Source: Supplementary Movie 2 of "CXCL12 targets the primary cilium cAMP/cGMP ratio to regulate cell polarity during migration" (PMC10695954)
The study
The authors alter the second messengers cAMP and cGMP inside the primary cilium, or at the centrosome, of mouse cortical interneurons and film how the cells migrate. The interneurons come from E14.5 medial ganglionic eminence (MGE) explants, electroporated and co-cultured on dissociated cortical cells.

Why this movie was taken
It is the example of a cell whose ciliary cAMP is buffered. The interneuron carries cytoplasmic GFP (green, cell shape) and 5HT6-cAMP Sponge tagged with mRFP (red), a cAMP scavenger sent to the primary cilium by the 5HT6 sequence. The white arrowhead marks the mRFP-positive cilium. Single panel, spinning-disk confocal, x20 objective, 7 µm z-stacks in 1 µm steps. The methods give one image every 5 min for this construct; 24 frames, no printed clock or scale bar. The black areas at the frame edges are not explained.

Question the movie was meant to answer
When ciliary cAMP is buffered, how do the cell's shape, its direction of movement and the red ciliary signal behave over time?

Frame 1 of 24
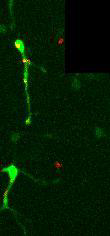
These are cortical interneurons crawling out of an MGE explant over unlabelled cortical cells. Such a neuron normally extends a leading process that explores and branches; the centrosome, often carrying a short primary cilium, advances into a swelling ahead of the nucleus, and the nucleus then jumps forward, aided by actomyosin contraction at the rear. Turning usually means choosing a new branch or making a new process from the soma. The cilium senses guidance cues, has its own cAMP pool and is not always exposed: in other migrating neurons it emerges as the swelling forms and sinks back during pauses [PMC9658458]. Here the 5HT6-targeted Sponge should bind ciliary cAMP and blunt that signal, testing whether it helps set cell shape and direction.

At the start, the upper interneuron is strongly polarized: its compact, ovoid soma trails a long, straight leading process with a swollen tip, probably a growth cone, and a faint side branch leaves near its base. Sponge-mRFP is concentrated in the soma and again just ahead of it, near that branch. Either spot could include the cilium, but no arrowhead is visible yet, mRFP also dots the process, and isolated mRFP spots lie outside any GFP-filled cell, so I cannot assign it. The lower cell body is about half again as large, with a forked process and other neurites, so it may be one branched interneuron or two overlapping ones. One frame cannot show whether either cell is moving, or whether buffering has altered it.

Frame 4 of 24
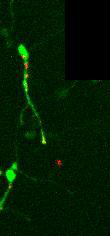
The upper interneuron is choosing a direction at the front of its leading process. Its growth cone splits within about 5 min into several short branches. By 15 min one daughter has outgrown the others, extending well beyond the original tip with a bright end, and bends about 20° from the old axis. The side branch near the soma has been withdrawn. Branching and selection therefore still operate in a cell carrying the Sponge.

The soma creeps a short way forward and elongates, without an abrupt jump. Sponge-mRFP shifts from the side of the soma to its front, and separate spots now lie farther along the proximal process. This fits organelles, perhaps with the centrosome and cilium, moving ahead of the nucleus before a translocation. Vesicles carrying the construct could look the same, so I still cannot assign the cilium.

The faint arm that makes the upper process look forked is probably not a sister branch. It can be followed down to the lower cell body, from which a thin process has grown up until it touches the upper process by about 10 min. The lower soma becomes more compact, and a small swelling appears beside it at the base of that thin process, as expected of a second, overlapping interneuron heading toward the upper cell.

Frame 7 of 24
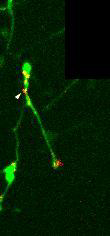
The upper interneuron is moving its soma along the axis its leading process has already chosen. The soma rounds up, elongates again and advances in every interval, with its longest step, about twice the earlier ones, in the last 5 min. Meanwhile the dominant branch keeps growing almost straight, until its growth cone reaches an isolated mRFP spot that had not moved and so was not part of this cell.

The arrowhead now assigns the cilium to an mRFP spot in the proximal leading process, well ahead of the soma. The soma meanwhile catches up with other mRFP deposits, which gather at its front. The cilium, presumably with its centrosome, therefore still leads the nucleus despite the Sponge, though I cannot trace this spot continuously from the earlier ones. Its absence earlier could mean that the cilium had not emerged, or only that it was hidden among the other deposits.

The lower neighbour prepares to move toward the upper cell. Its thin process now clearly links its swelling to the upper cell's leading process, and the swelling enlarges as cell-body material fills it. mRFP gathers at that end, fitting organelles advancing ahead of a nucleus, although the neighbour still overlaps a second soma.

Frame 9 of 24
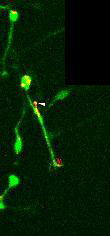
The upper interneuron is advancing its cilium, and presumably the centrosome, along the chosen branch before the soma follows. A discrete Sponge-mRFP spot lies past the point where the neighbour's process touches, in a new swelling of the dominant branch, about two soma widths beyond the previous arrowed position after one 5-min interval; it then stays near there and is arrowed. It sits at the rear edge of the swelling, facing the soma. Extended cilia in other migrating neurons also mostly point backward and emerge while the swelling forms [PMC9658458]. The soma first elongates and steps forward, then slows and rounds up, a thin neck joining it to the swelling. This looks like preparation for nucleokinesis, though other mRFP deposits remain in the soma and the spot is unmarked between the two arrowheads. The growth cone stalls beside the immobile mRFP spot and splays into short branches, possibly probing it.

The overlapping lower cells separate: one soma jumps away along the thin process toward the upper cell, showing that this is its own leading process, while the other stays behind. Two further somata enter behind their leading processes, showing that fast translocation is common here; their ciliary state is not identified.

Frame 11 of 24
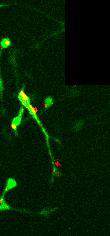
The upper interneuron now brings its soma toward the swelling it had prepared. Its soma creeps forward for the first 5 min, then covers about two to three times that distance in the next, closing much of the gap. It changes from round to spindle-shaped, as expected of a nucleus moving into the process. A fine strand runs off behind it, but the neighbour's leading process is crossing there, so the pointed rear is weak evidence for actomyosin squeezing.

The discrete ciliary spot is lost at 5 min, when mRFP is drawn out along the swelling, and a spot bulges again from the edge of the process at 10 min, close to the last arrowed position. The cilium may have retracted and re-emerged, or been masked by other mRFP; without an arrowhead that remains provisional. Ciliary buffering has not blocked translocation or turned this cell.

Its front is less committed: the growth cone edges past the immobile mRFP spot but thins and splays, while a fine side branch sprouts at a slight bend in the mid-process, perhaps a new directional option.

The neighbour below also jumps toward the upper cell, along its own leading process. Its mRFP shifts from front to rear, so the soma probably overtook that deposit.

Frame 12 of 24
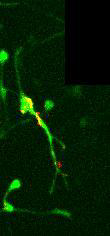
The upper interneuron is starting another step of the two-stroke cycle while its front keeps several directions open. Its soma advances modestly, but the proximal Sponge-mRFP moves farther, stretching into an elongated cluster along the thickened leading process and reopening a gap to the soma. This fits the centrosome and cilium being pulled forward again, although with no arrowhead the cluster may also include vesicles. Ahead, the growth cone resolves into diverging thin branches beyond the immobile mRFP spot, and the mid-process side branch lengthens. Branch production therefore persists with the Sponge, but the soma still follows its original axis.

The lower neighbour jumps against the upper soma, carrying its mRFP deposit at its rear. The now clearer process running away behind the upper cell is probably the neighbour's leading process, so the two cells seem to be crossing, not fusing.

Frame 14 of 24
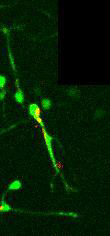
The two interneurons are passing each other, each following its own leading process. Within 5 min their overlapping somata pull into two bodies, and by 10 min a clear gap separates them. The neighbour jumps and then pauses, while its process, now clearly its own, lengthens away from the upper cell; this supports crossing over fusion. The neighbour's Sponge-mRFP now sits ahead of its soma, not behind it.

The upper interneuron advances in modest steps, its soma stretching and then rounding up. Sponge-mRFP gathers at the soma front, while the proximal cluster breaks into spots strung toward a swelling at the base of the side branch. Organelles, perhaps with the centrosome and cilium, may be moving there before the next nuclear step, but no arrowhead identifies the cilium.

The side branch fades distally as its base broadens. At the front, one terminal branch thins while its sister persists and splays at its tip. Branch selection thus appears to continue despite the Sponge, still without a turn.

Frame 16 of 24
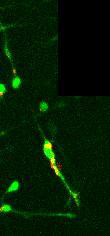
The upper interneuron makes its clearest nuclear jump, again along a path already entered by its organelles and its cilium. In the first 5 min the soma elongates and advances less than its own length, while the swelling in the leading process moves forward; the arrowhead now assigns the cilium to a curved Sponge-mRFP streak beside it. The streak lies outside the GFP outline, as expected of a cilium extended from the surface before nucleokinesis. It is about as long as the soma, however, far longer than the roughly half-micrometre cilia described in MGE neurons [PMC9658458], so the construct may lengthen or smear it. In the next 5 min the soma covers nearly four times that distance, its longest step so far, and overruns the streak's position. The streak is gone: mRFP lies both ahead of the soma and at its rear, so the cilium may have moved on, been overtaken or been withdrawn.

A fine process trails behind the soma. With the neighbour far away, it is probably this cell's own, consistent with rear detachment and contraction.

The side branch and weaker terminal branch withdraw, while the surviving branch lengthens and then forks at its tip. Buffering permits branch selection and repeated nucleokinesis, with direction held. The neighbour pauses, then jumps the opposite way, its mRFP spot leading.

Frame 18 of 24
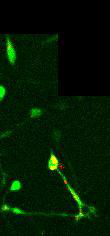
The upper interneuron is setting up another two-stroke cycle while its front opens two clearly divergent routes. The soma advances by two similar, modest steps and shortens from spindle to teardrop, and its trailing process has withdrawn by the first 5 min. Ahead, the cytoplasmic swelling moves close to the growth-cone fork, leaving a thin proximal process. A discrete Sponge-mRFP spot advances faster than the soma, widening the gap. It is the best candidate for the cilium, probably with its centrosome, but is unmarked; a vesicle could look alike. Bright mRFP remains at both ends of the soma.

The growth cone forks within 5 min. One branch meets the tip of an approaching interneuron's process and stays in apparent contact, while its sister splays elsewhere. Contact may influence the choice, but the soma has not turned.

The oppositely migrating cell, probably the earlier neighbour, pauses and then jumps into the swelling ahead of its soma, with mRFP at its front.

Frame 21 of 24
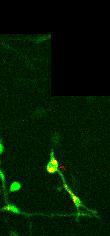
The upper interneuron has entered the pause phase of its cycle. Its soma makes almost no progress over 15 min, and the small shift seen between 5 and 10 min is largely shared by the immobile mRFP spot beside it, so it is mostly drift. The soma rounds up with a short stalk at its rear. Its leading process is still remodelling: Sponge-mRFP first strings out along it, then gathers in the swelling just behind the fork, which becomes compact by 15 min. That looks like organelles parking ahead of the nucleus, perhaps with the centrosome. The earlier discrete spot cannot be followed and no arrowhead marks the cilium, as would fit a cilium sunk into the cell during a pause [PMC9658458], although other mRFP could simply hide it.

The fork remains undecided. One branch extends and retracts within 10 min, while thin branches persist in a more divergent direction. The approaching interneuron's process appears to grow on past the fork, suggesting crossing rather than contact arrest, although overlap obscures whose tip is whose.

The oppositely migrating cell rounds, then jumps out of view, mRFP leading. Another neuron jumps along its leading process within 5 min, so the upper cell's pause is not a culture-wide stall.

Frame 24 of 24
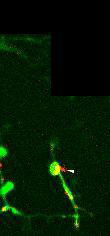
The upper interneuron remains in its pause but resolves its front, favouring one branch. Its soma shifts only slightly and rounds fully by 15 min, while its rear stalk thins to a fine strand, as expected of rear withdrawal. Inside the soma, separated Sponge-mRFP deposits merge across the front by 10 min, then gather on the side facing the arrowed spot.

From 10 min the arrowhead places the cilium right beside the soma, not in the distal swelling, so the mRFP there is more likely vesicles or other organelles. The arrowed signal coincides with the immobile mRFP spot, which belongs to no part of this cell. It now bridges to the soma, however, and by 15 min is brighter than the spot alone had been, so a newly extended cilium may overlap it. If so, the cilium has emerged before any visible nuclear step.

The swelling falls back from the fork. One branch lengthens and thickens, carrying mRFP to its tip, while the divergent branch fades. The approaching process now reaches only about the fork, so it may have drawn back, or part of what lay beyond was the upper cell's own branch.

Over nearly two hours, this Sponge-expressing cell kept branching and translocating, yet its soma largely held one axis. Without a control, causation remains open.

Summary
A migrating interneuron explores with a branching leading process, moves organelles and centrosome into a swelling ahead of the soma, then brings the nucleus forward. The Sponge-expressing cell performed this cycle for about 115 min. By 15 min its growth cone had branched and one daughter dominated. By 40 min the arrowed ciliary signal lay beyond the soma, in a swelling. The soma took moderate steps at 25–35 and 45–50 min, then made its one large jump at 70–75 min, about 2.5 times the earlier maximum, just after the swelling had advanced and a ciliary streak had appeared outside the cell outline. Between 55 and 65 min it passed an oppositely moving neighbour, each cell keeping to its own process. Side and terminal branches formed and withdrew, and the front forked again by 75–80 min. From about 85 min the soma stopped and rounded up beside an mRFP spot present since the start. By 115 min one front branch dominated, but the nucleus had not followed. Actomyosin contraction and centrosome position are inferred, since neither was labelled.

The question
Partly. The cell stayed polarized, with one dominant leading process, transient branches and a soma alternately elongated and round (frames 1, 12, 18, 24). Its path was nearly straight, bending by only about 20°, with no reversal; every soma step stayed within the same leading process despite branch options (frames 9–21). The ciliary signal was intermittent: arrowed only in frames 7, 9, 15, 23 and 24, it led the soma in the first three, as expected of a cilium that emerges before nuclear movement and sinks back afterwards [PMC9658458]. Retraction is not shown directly, since other mRFP may hide the cilium, and the last position overlaps the immobile spot. In the companion movie, a cell with ciliary cGMP buffered reversed its polarity, so the direction held here is not common to both Sponges; but those are two single cells. Without an untreated control or cAMP readout, the movie suggests directional persistence but cannot attribute it to buffering.

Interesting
First, side branches formed without redirecting the soma. Branch production may be separable from nuclear commitment to a branch. The observation is firm for this cell; the link to ciliary cAMP is a guess. Compare many Sponge and inactive-Sponge cells with a centrosome marker, scoring which branch centrosome and nucleus enter.

Second, much Sponge-mRFP lay outside the arrowed cilium, redistributing around the soma and along the process, and the streak before the large jump was about as long as the soma, far longer than the short cilia described in MGE neurons [PMC9658458]. Some may mark secretory or endosomal cargo and could buffer cAMP there too; the construct might also lengthen the cilium. I am confident of the distribution, not its identity. Label Arl13b, Golgi and endosomes, and measure cAMP in cilium and cytoplasm separately.

Third, the growth cone stalled and splayed at the immobile mRFP spot, and the soma later paused there. It could be debris or another cell's remnant acting as a local cue. My confidence is low, as ordinary pauses could coincide. Test with membrane and death markers, or place labelled debris in a cell's path.

